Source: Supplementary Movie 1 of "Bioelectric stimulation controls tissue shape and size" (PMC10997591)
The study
The authors grow hollow epithelial tissues in 3D gels, apply a direct-current electric field in a perfused bioreactor, and film how the tissues respond. The main model is the cyst formed by MDCK-II canine kidney cells: single cells seeded in Geltrex basement membrane gel grow for 96 h into a single-layered shell of cells around a hollow lumen, which occasionally contains cell debris.

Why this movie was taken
It is part of the basic description of a cyst under medium current (1.1 mA/mm², about 7.5 V/cm), with no inhibitor stated. Both panels show the same cyst in a 40x confocal view. Left, green: membrane dye (MemGlow 488). Right, cyan: nuclei (Hoechst 33342). "Field -->" marks when stimulation is on (3 h); the anode is on the left and the cathode on the right. One frame every 10 min; the printed clock runs from 0 to 180 min. Scale bar 50 µm.

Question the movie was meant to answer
Does the cyst, including its cell layer, lumen and nuclei, change during electrical stimulation, and if so how, where and when?

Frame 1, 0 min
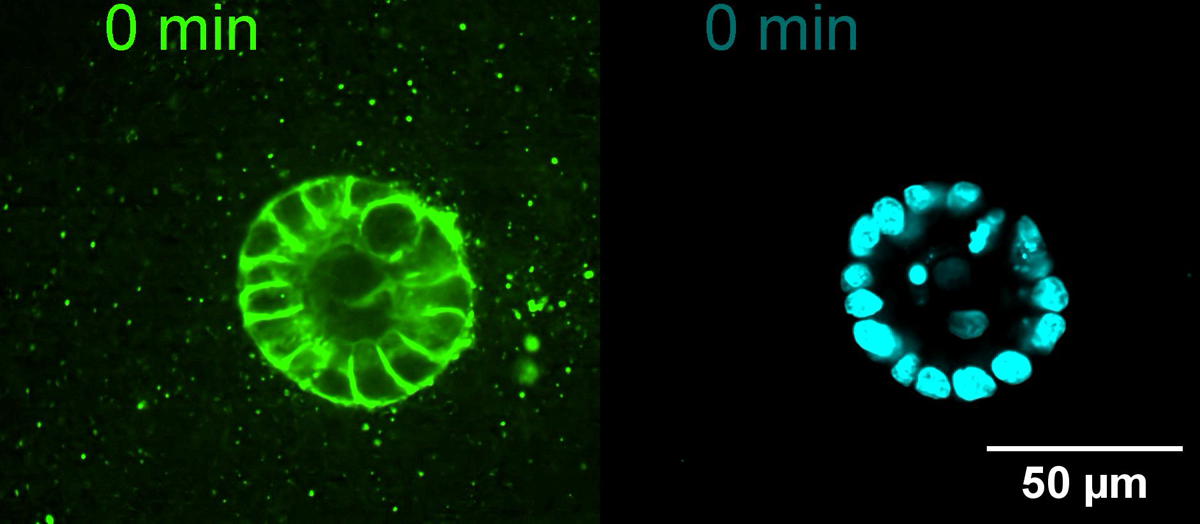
This cyst is a closed epithelium, one cell layer thick. In MDCK cysts generally, the apical faces line the lumen and the basal faces grip the basement membrane gel. Tight junctions seal the cells together, and ion transport, notably apical chloride secretion driven by basolateral pumps, draws water inward and inflates the lumen. Stiff, contractile cell borders resist that pressure, so size and shape reflect a balance of transport, leak and tension. The experiment asks whether an imposed current upsets this balance, and whether the anode- and cathode-facing sides respond differently. At 7.5 V/cm, roughly 45 mV would drop across a body this wide (about 60 µm), enough to plausibly bias ion flow or membrane potential.

The field marker is not yet on, so this is the baseline. The cyst is nearly round, with tall, wedge-shaped cells whose lateral membranes point toward a small lumen, about 25 µm wide. Nuclei form a ring near the basal side, as expected of a polarised layer. The tissue is still proliferating: one cell on the upper cathode-facing side has rounded up, and its chromatin is condensed into a bar, probably a metaphase plate. A small, compact, bright Hoechst body near the lumen is probably a dying cell's nucleus; the fainter ones inside could be shed cells or out-of-focus nuclei.

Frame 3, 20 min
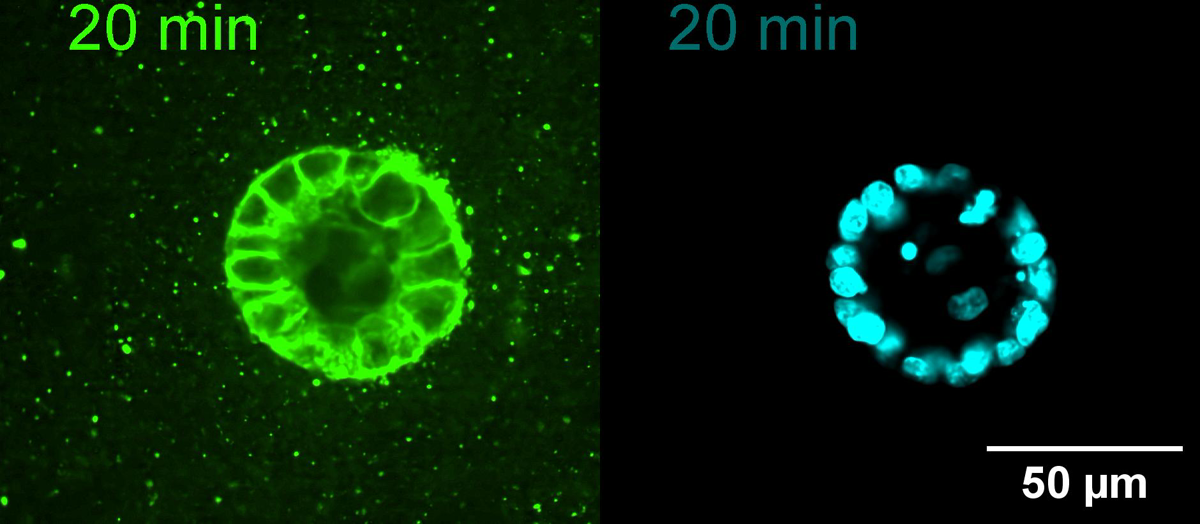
The cyst is holding its baseline balance of fluid transport and wall tension. The field marker is still off, so nothing here can be credited to the current. The outer outline remains nearly round and about 60 µm wide, and tall cells still surround a single lumen. The lumen looks more open, but the side opposite the mitotic cell is now cut more obliquely, with blurred borders and different nuclei in view, so a shifted optical plane or cyst rotation could explain this without real inflation.

The dividing cell has not separated its chromosomes. It stays rounded, and its condensed chromatin has gone from a bar to an irregular, bent mass. It may still be aligning chromosomes, or its plate may be turning, so my metaphase call is less certain. The compact Hoechst body persists, and tiny bright bodies sit beside the cathode-facing nuclei, probably apoptotic fragments or micronuclei. Some cell death therefore probably precedes stimulation.

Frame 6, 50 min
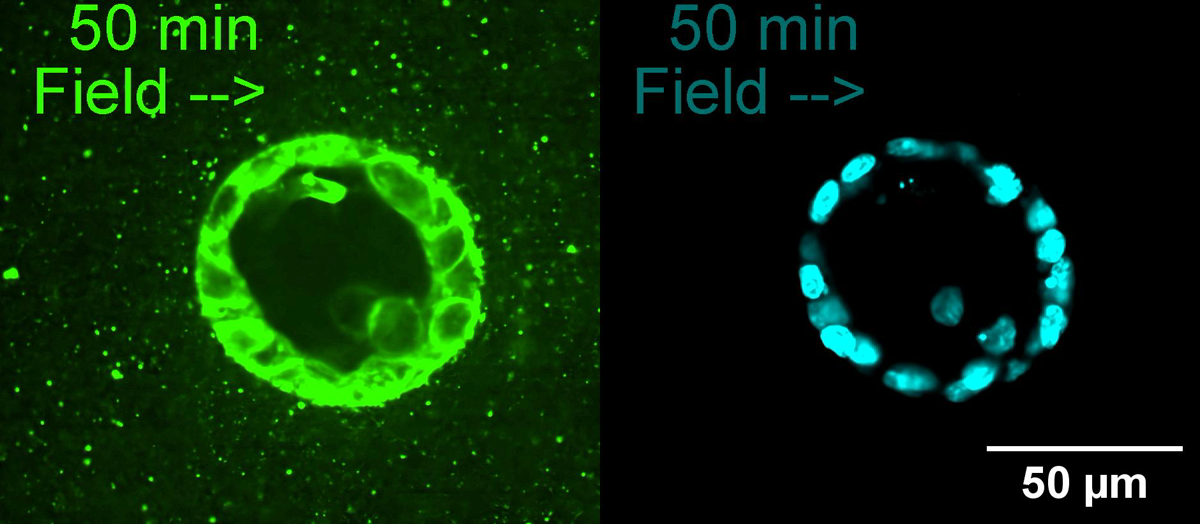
The cyst is inflating: fluid is entering the lumen faster than it leaks out, stretching the epithelium. Growth was already under way by 30 min, when the field marker first appears: in an unchanged optical plane, outer width rose from about 63 to 66 µm between 20 and 30 min. It then reached about 70 and 74 µm, while the lumen widened from about 30 to 50 µm. Approximating both as spheres, they gain broadly similar volumes, so the fluid probably came from outside rather than from shrinking cells.

The cells flatten to accommodate this, and nuclei on the anode-facing and upper sides elongate along the wall. The anode-facing wall is thinnest (about 8 µm at its upper part, against 13–15 µm toward the cathode), perhaps reflecting polarised mechanics, cathode-directed crawling or ion flow. Field-driven ion transport followed by osmotic water is a plausible cause, but heating or electro-osmosis is not excluded.

The mitotic cell's chromatin remains unseparated, suggesting a delay that began before stimulation. The opening lumen exposes a folded, membrane-bright body under the upper wall. At 40 min it held the compact Hoechst body and now shows only specks, so it is probably a dead, already shed cell, fragmenting or moving through the plane.

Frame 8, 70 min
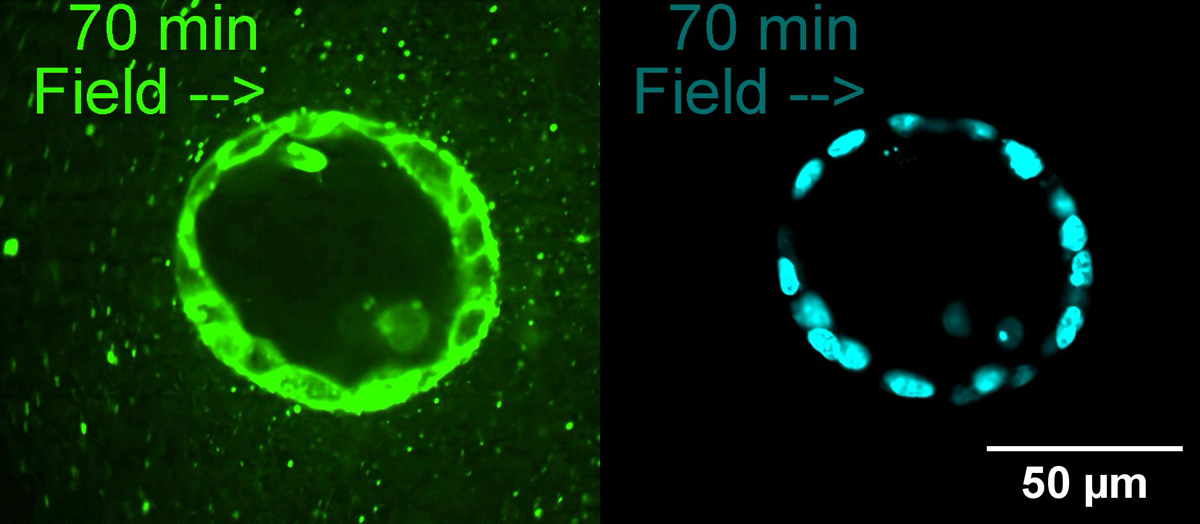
The lumen is still taking up fluid, and the epithelium is accommodating it by stretching rather than adding cells. Outer width rises from about 73 to 78 and then 82 µm while the lumen widens from 50 to about 67 µm. Again both gain similar volume, so wall tissue is roughly conserved and the water must come from outside. The wall stays continuous, implying that junctions are holding well enough to retain pressure. Since width grows at a near-steady pace, volume influx has not yet slowed.

The same nuclei can be followed around the ring, spaced further apart. The cells are becoming squamous: the anode-facing wall is down to about 5 µm, against 9 µm toward the cathode. The lower anode-facing wall stays thick, however, so local differences in stiffness or crowding probably add to any field polarity.

The mitotic cell is now flattened along the wall, its chromatin still one dense mass, so division looks stalled. Two cell-like bodies in the lumen are fading; one nucleus contains a bright speck, suggesting shed, dying cells, though drift out of plane could contribute.

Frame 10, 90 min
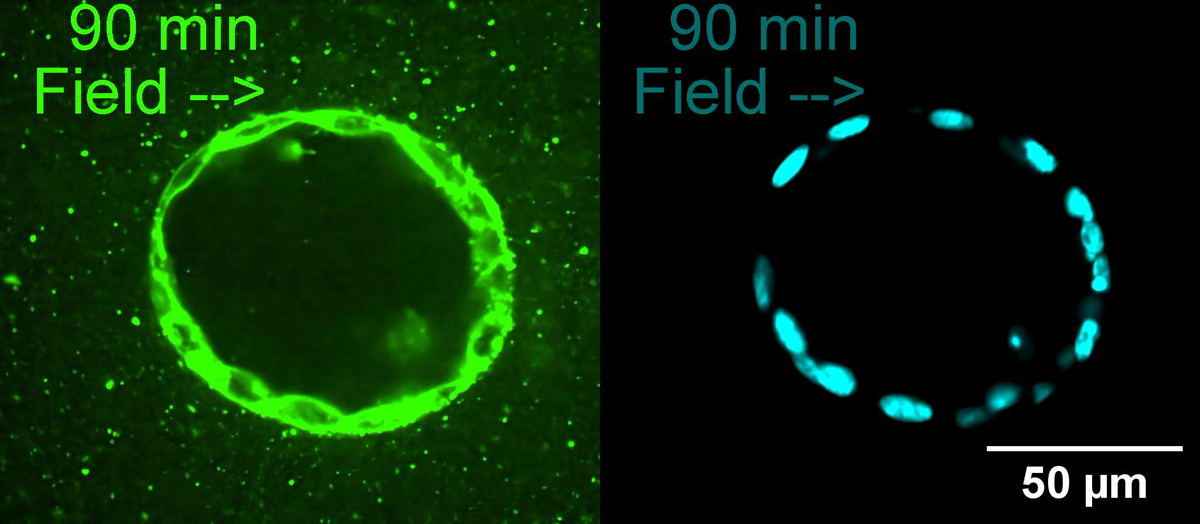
The lumen is still filling without visible slowing: outer width rises from about 82 to 92 µm, and the lumen from about 67 to 79 µm. As spheres, the lumen gains nearly the same volume as in the previous 20 minutes. Fluid is still outpacing leakage, and the epithelium shows no visible tear or collapse.

The stretch is shared unevenly. The anode-facing wall is now only about 3 µm at its thinnest, with a wide nucleus-free stretch, while cathode-facing nuclei remain closely spaced in a wall of roughly 10 µm. The thick lower anode-facing region is now yielding too: its crowded nuclei spread apart and its cells become lens-shaped, probably using up their spare height as reserve surface.

The presumed mitotic cell is flattened with the wall, and its chromatin now has an oval outline. It nevertheless stays uniformly bright and slightly knobbly, without the mottling seen in several neighbouring nuclei, so it is probably still condensed, seen edge-on in a squeezed cell. Return to interphase cannot be excluded, but nothing shows chromosome separation. One luminal nucleus has left view, while another keeps its bright speck, probably condensed chromatin in a dying shed cell.

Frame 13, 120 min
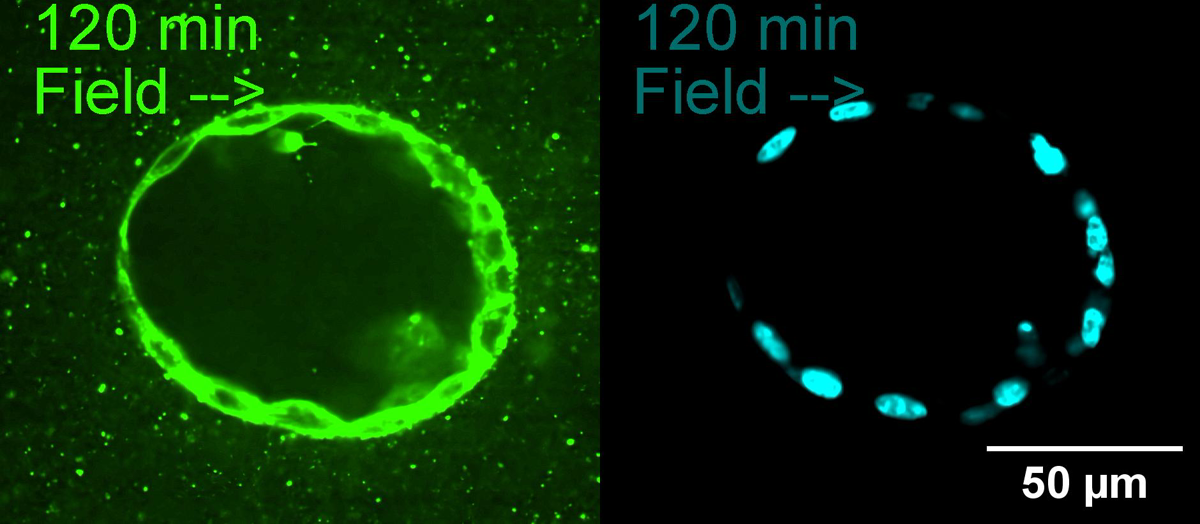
Inflation has reached a plateau. Most of the gain came in the first 10 minutes, when outer width rose from about 93 to 100 µm; the cyst then dipped to about 97 µm at 110 min and is now about 102 µm. The optical plane alternates between these frames, and in matching planes enclosed area grew only about 4% (90 to 110 min) and 1–2% (100 to 120 min), against more than 20% per 20 minutes before. Influx is now nearly balanced by leakage or wall tension, although growth in depth cannot be seen. The cyst has become mildly elongated along the field axis, about 102 by 86 µm.

The anode-facing cells have given most of the stretch. Their wall is roughly 2 µm at its thinnest, with a long nucleus-poor stretch, while cathode-facing cells remain boxy, about 11 µm tall, with closely spaced nuclei. Lumen pressure is shared, so this asymmetry suggests a difference in stiffness, contractility or gel resistance, or cells shifting toward the cathode. In other cysts of this study, tracked nuclei do move along the wall toward the cathode; here their distribution is still close to even. The epithelium still looks continuous.

The presumed mitotic cell's chromatin remains bright, dense and unseparated. The probable dying luminal cell keeps its condensed Hoechst speck.

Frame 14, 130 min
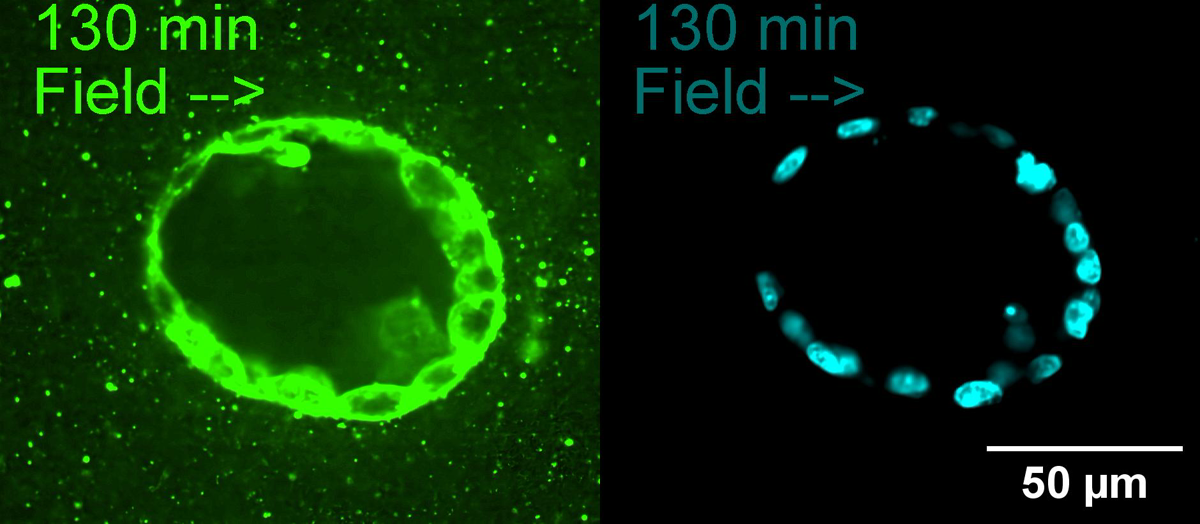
The cyst has abruptly deflated with the current still on. Outer width falls from about 102 to 92 µm and the perpendicular diameter from about 86 to 78 µm, while the lumen narrows from about 88 to 74 µm. The gel particles around it have changed, so the optical plane has moved and exaggerates the drop; but the cyst is also clearly smaller than at 110 min, and if depth shrank in proportion the lumen lost roughly a third or more of its volume. Such fast loss suggests that pressure opened a junction or small rupture and the stretched, contractile wall squeezed fluid out. No gap is visible in this plane, so the leak site is unknown.

The epithelium recoils: lower-wall cells regain height and bulge into the lumen, and anode-facing nuclei move closer together. The anode-facing edge retreats furthest, consistent with its greater stretch. A focus shift alone is unlikely to produce such rounded cells.

The presumed mitotic cell is round again, with bright, lobed chromatin, strengthening the case for stalled division. The dying luminal cell remains. The folded membrane body seen under the upper wall since about 40 min now lies against the wall as the lumen shrinks: it is old luminal debris, not a newly formed flap.

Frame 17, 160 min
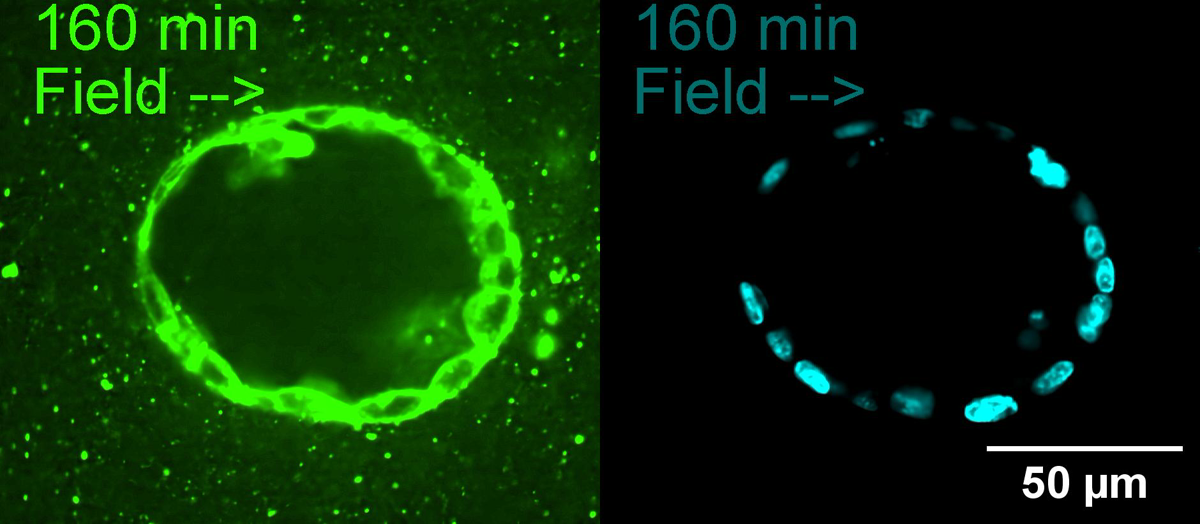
The cyst has resealed enough to hold pressure and is refilling, so the deflation was a transient release rather than a lasting failure of the epithelium. Outer width climbs steadily from about 92 to 99 µm and the perpendicular diameter from 78 to 82 µm, roughly 20% more enclosed volume if depth follows. Slight expansion is already under way by 140 min, in an unchanged optical plane, implying that the leak closed within minutes, probably by junction repair or contraction around it. Refilling is slower than the earlier inflation, so influx may be weaker or some leakage persists.

The wall cells give up their recovered height: lower-wall bulges flatten, anode-facing nuclei elongate, and cathode-facing cells remain thicker. About two thirds of the nuclear signal in this plane now lies in the cathode-facing half, up from just under half before the field, so the asymmetry survives the pressure loss and may include some cells shifting toward the cathode.

The presumed mitotic cell flattens again, with chromatin still dense, lobed and unseparated. The luminal cell loses its outline and its Hoechst speck dims, consistent with breakdown or defocus. The membrane body under the upper wall again shows tiny Hoechst specks like those of 50–70 min, as expected of dead-cell debris re-entering the plane rather than a wall cell beginning to extrude.

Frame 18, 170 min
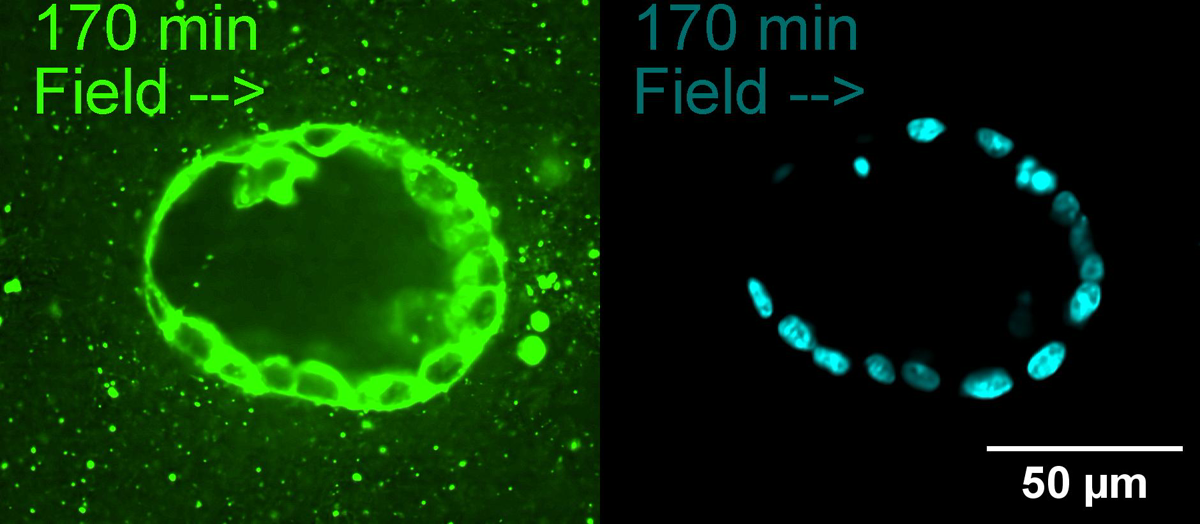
The cyst has deflated a second time with the field still on, so the repair at 130–140 min was only temporary. Outer width falls from about 99 to 93 µm and the perpendicular diameter from 82 to 74 µm, so the cyst loses about a fifth of its enclosed volume if depth follows. Repeated slow filling and abrupt release suggests continuing influx against a seal that opens under tension. It yields slightly below the earlier peak of 102 µm, perhaps because the previous leak site is weakened. No gap is visible.

Lower-wall cells again shorten along the wall and bulge into the lumen, showing that the epithelium remains elastic or contractile. The anode-facing wall stays thin and now retreats least, unlike in the first collapse.

The membrane body under the upper wall comes fully into view, with a cell-like outline and a compact, bright Hoechst body like the one seen in the lumen before the field. This is most simply the same dead, shed cell, stuck to the apical surface and brought back into the plane as the cyst shrinks; nothing ties it to the leak. The presumed mitotic cell's chromatin now forms one large rounded lump beside smaller ones, raising the possibility of death or a failed exit after stalled division. Changed nuclei in the upper wall indicate some plane shift.

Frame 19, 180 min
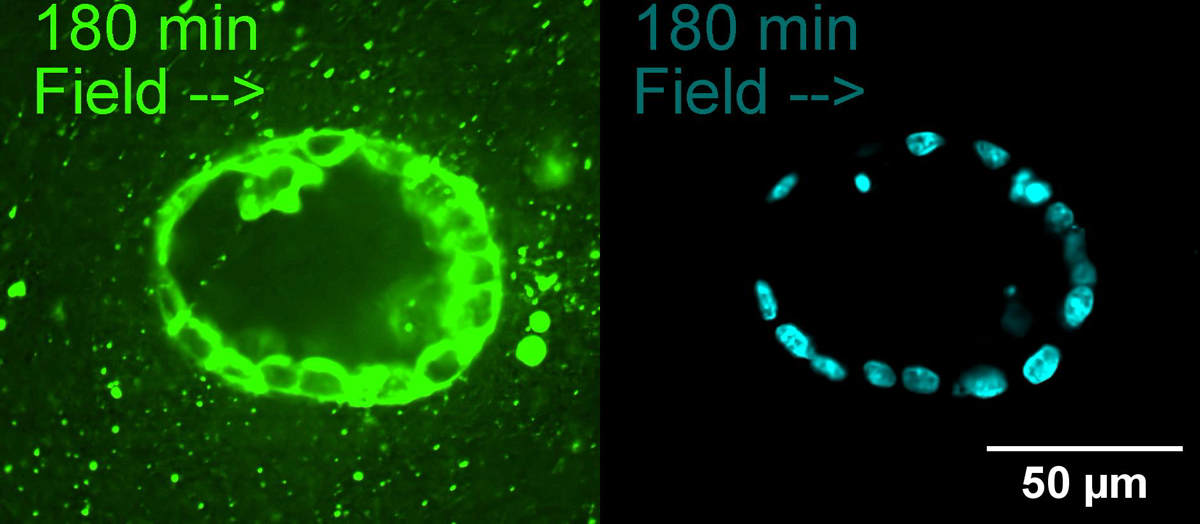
The cyst is still losing fluid with the field on, but more slowly. Outer width falls from about 93 to 89 µm and the perpendicular diameter from 74 to 71 µm, roughly 10% of the enclosed volume if depth follows; the optical plane is unchanged, so this shrinkage is real. After the first collapse it was regrowing within 10 minutes; this time it is not, so the seal probably remains leaky or influx has weakened.

The anode-facing wall, which had barely moved at 170 min, now supplies most of the retreat. It thickens to roughly 4 µm, and lateral borders reappear between its lower cells, so its lag was a delay rather than lost recoil. It remains thinner than the cathode-facing wall, so the asymmetry persists to the end, and the cyst stays elongated and well above its 60 µm baseline.

The dead cell stuck beneath the upper wall keeps its compact, bright nucleus, and the presumed mitotic cell's chromatin remains lumped, one large body beside smaller ones, leaving arrest, failed exit or death unresolved. A nucleus newly sharp in the upper anode-facing wall probably reflects a small shift of the tissue through the plane.

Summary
The cyst behaves as a sealed, pressurised epithelium: its size reflects fluid entering the lumen, leakage between cells and wall tension. From 0 to 20 min, before the field, tall cells surround a small lumen in a cyst about 60 µm wide. The field marker is on by 30 min, when slight growth is already visible, and by 50 min the cyst is clearly inflating. It reaches about 100 µm by 100 min and then plateaus, ending slightly elongated along the field axis (about 102 by 86 µm at 120 min). The existing cells flatten and their nuclei spread apart and elongate, most strongly on the anode-facing side, while cathode-facing cells stay thicker. Water probably follows ions into the lumen, though no ion or flow was measured. By 130 min the cyst has abruptly deflated and the cells regain height. It refills from 140 to 160 min, then deflates again at 170–180 min. Influx therefore probably continues against a seal that yields and partly repairs. The cyst ends about 89 µm wide, elongated and still asymmetric.

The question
Yes, the cyst changes: during stimulation its lumen inflates, its wall thins and its nuclei spread and flatten. Compare 0 min with 50 and 100 min. The change is asymmetric, with the anode-facing wall thinning most, and it is partly reversible, with deflation at 130 and 170–180 min and refilling at 140–160 min. Growth is too large for focus shifts to explain, although a changed plane exaggerates the 130 min drop. The movie answers how, where and when clearly for this cyst, but alone only partly answers whether the field is the cause: there is one cyst, a short baseline and a single optical plane. Companion movies strengthen the link. A cyst filmed for an hour without field (Supplementary Movie 3) barely changed in area, then roughly doubled it under current. Mechanism and leak site are not shown.

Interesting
1. Fill, release and refill. Deflation within 10 min followed by regrowth suggests a tension-opened leak that reseals. I am fairly confident of the cycle, but not of its site. Another cyst (Movie 5), which the authors describe as rupturing, also inflates, collapses and regrows with the field on. Fast 3D imaging with a junction marker and a dextran tracer, in lumen or medium, could locate the leak.

2. Wall asymmetry. The anode-facing wall thins to about 2 µm while the cathode-facing wall stays near 11 µm. Two explanations compete: sides that differ in stiffness, contractility or gel resistance, and cells moving toward the cathode. In other cysts nuclei crowd toward the cathode (Movies 2 and 10), and the thick side switches when the field is reversed (Movie 7), so field dependence is likely in general. Crowding is weaker here: the cathode-facing half holds a little under half of the nuclear signal in this plane at baseline and about two thirds by 160 min. Tracking every cell in 3D while imaging myosin would separate the two.

3. A dividing cell that never visibly separates its chromosomes. Its chromatin stays bright and dense throughout and ends lumped, suggesting arrest, failed exit or death. Confidence is moderate: its flattened, oval form at 80–110 min is ambiguous, and the delay seems to predate the field. Histone and tubulin reporters with a caspase sensor, without Hoechst and at lower light dose, would help.

